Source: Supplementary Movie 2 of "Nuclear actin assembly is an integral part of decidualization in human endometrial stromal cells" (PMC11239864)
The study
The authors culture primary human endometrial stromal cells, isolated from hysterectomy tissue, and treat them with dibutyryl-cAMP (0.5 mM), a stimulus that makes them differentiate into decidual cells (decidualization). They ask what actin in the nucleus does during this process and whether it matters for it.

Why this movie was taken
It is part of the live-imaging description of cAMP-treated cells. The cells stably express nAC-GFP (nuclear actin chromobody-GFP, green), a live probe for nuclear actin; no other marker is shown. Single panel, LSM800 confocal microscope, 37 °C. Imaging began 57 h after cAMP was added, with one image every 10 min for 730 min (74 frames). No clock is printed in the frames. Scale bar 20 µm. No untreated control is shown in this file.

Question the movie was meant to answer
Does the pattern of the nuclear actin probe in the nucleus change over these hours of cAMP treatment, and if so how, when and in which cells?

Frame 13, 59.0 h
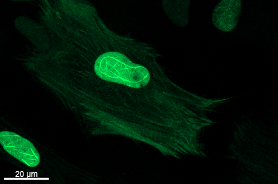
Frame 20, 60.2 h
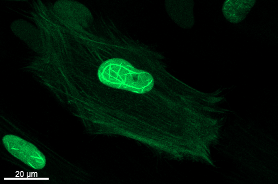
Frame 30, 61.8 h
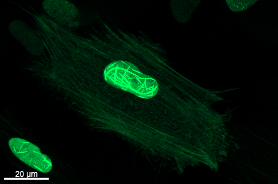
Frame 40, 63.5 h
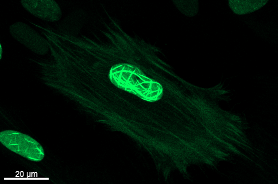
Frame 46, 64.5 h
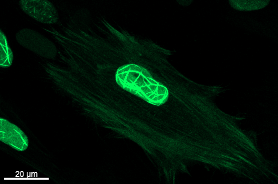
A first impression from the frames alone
The nucleus rides over a fixed obstacle: leading-edge notch, then inner hole, then exit at the rear. Seen: the edge notch at 58.3-58.7 h, the inner dark spot at 59.0-60.3 h, the dark gap at about 63.5 h and the spot near the rear at 66.0 h all lie within about 1-2 µm of one place in the field, while the nucleus slides about 15 µm past. A second small edge notch at 59.0-59.7 h moves on with the nucleus, as if the leading edge split around an object and then closed. Inference: something fixed below or above the nucleus indents it for about 7.5 h, and the actin lattice crosses this site without a lasting break. Filaments either pass at another height or break and rejoin as they cross. A nucleolus would travel with its nucleus, so it is unlikely.

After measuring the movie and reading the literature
Moving nucleus slides over a nearly fixed obstacle
In one stromal cell, a small dark dent stayed in almost the same place in the field for seven hours while the nucleus crept past it by about 17 µm, and the two nuclear actin filaments that could be followed across the spot showed no gap in images taken every 10 minutes.

What cannot be tested comes first: there is no z data, no envelope marker and no transmitted light, so neither the dent's depth nor the object behind it has been seen. The evidence is one event in one nucleus.

Within those limits the observation is strong. The nucleus creeps toward the lower right and rotates. A test that did not choose the spot in advance ranked local darkness at 269 field positions over frames 12-54. One place, (135,77), stood out: mean rank 0.009, next best distant place 0.174, and the best trajectory moving with the nucleus 0.197. The site (135,78) was among the darkest tenth of the nucleus in 40 of 43 frames. Tracked, the spot varies by 0.7 µm SD in the field while crossing 17 µm of nucleus. Other dark lattice cells stay with the nucleus.

The first reading needs narrowing. A dark patch rides with the leading lobe for about 9 µm before stopping near frame 10. The spot later wanders by up to 3 µm, and its exit is not resolved in frames 56-59. A fluorescent body then appears outside the rear rim near the last hole position in frames 60-65; it could be the obstacle or a scrap of nucleus.

The best explanation, about 70%, is that something outside the nucleus and nearly still dents it from one side. The spot starts as an open edge notch beside cytoplasmic fibres. A nucleolus would travel with the nucleus. A shadow should dim filaments; they stay near saturation, though clipping could hide mild dimming, and on-spot maxima were slightly low in 9 of 9 cases. A fold travelling backward remains possible.

Do filaments survive the passage? Two were followed, and neither showed a gap in any sampled frame. But the spot centre never came closer than 2.8 px to these paths, rerouting is possible, and an earlier filament at the nuclear tip was interrupted in frames 7-11 before looking whole at frame 12. 'No lasting gap' is supported; 'never broken' is not.

No repeat was found in the other tracked nuclei or in the two other movies. Dark folds and notches in untreated cells (Fig. 1e) show that dents are not specific to cAMP. The passages and figures viewed, including Supplementary Figs 1-2, do not describe the event.

Nuclei bypassing fixed microposts through transient invaginations are known (PMC9376816). What is left as new is only the intranuclear actin lattice carried past such a site. Z-stacks, a lamin label and micropost substrates would decide it.

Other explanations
1) Nucleolus or chromatin body: nucleus-fixed trajectories rank 0.197 against 0.009 for field-fixed, and it opens to the edge; under 5%. 2) Optical shadow of debris: the real edge notch and unsuppressed filaments speak against it, but saturation at 254 hides modest dimming, and on-spot local maxima in frames 23-34 and 51-53 were mostly a little below the off-spot median (9 of 9 below, e.g. 216 vs 225, 180 vs 248, 246 vs 248); about 10%. 3) Chance alignment of dark lattice cells: next best field position 0.174; under 3%. 4) Detector or scan defect: under 2%. 5) Envelope fold or groove that travels backward through the nucleus at nuclear speed, without an outside object: not excluded without z; about 12%. 6) The rear body as a shed or herniated piece of nucleus rather than the obstacle: open, independent of the above.

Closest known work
PMC9376816 (opened by passages), nearest: migrating fibroblast nuclei form transient deep local invaginations around fixed microposts, without a changed trajectory. Same: stationary obstacle, notch, transit, recovery. Differs: engineered posts, lamin and envelope markers, F-actin examined outside the nucleus. PMC4377574 (opened by passages): invadopodia indent nuclei by 400-500 nm; anchored actin structure, cancer cells, no long transit in the passages read. PMC12583611 (opened by passages): same probe; nuclear F-actin follows envelope rupture in 3 µm constrictions; here some filaments precede the stationary phase and the lattice outlasts it. PMC6929123 (opened by passages): hormone-induced envelope invaginations in Ishikawa endometrial cells. PMC12302533 (not opened, abstract opening): nanopillars deform and rupture nuclei. Left as new: only the intranuclear filaments followed past a stationary dent.

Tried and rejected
Cytoplasm cross-correlation as drift reference: regions disagree (+30,+9 px below the nucleus, -21,-14 px top right), so no fiducial; it speaks against one common field drift. Step correlation of spot and nucleus weak (0.26, 0.25), not used. Dark-minimum tracking in the left nucleus and two Movie 1 nuclei found no stable field-fixed spot. Local-maximum filament test was uninformative: no maximum lay within 3 px of the site in 24 of 33 frames, and the 9 found were at or slightly below the surrounding median. Path tracing replaced it, with limits: endpoints snap, a path may reroute through the lattice, saturation hides dimming, and the spot centre was never closer than 2.8 px to either path, so direct overlap is not shown. A tip-filament gap at frames 7-11 closes by frame 12, which counts against 'never broken'. First drift script failed.

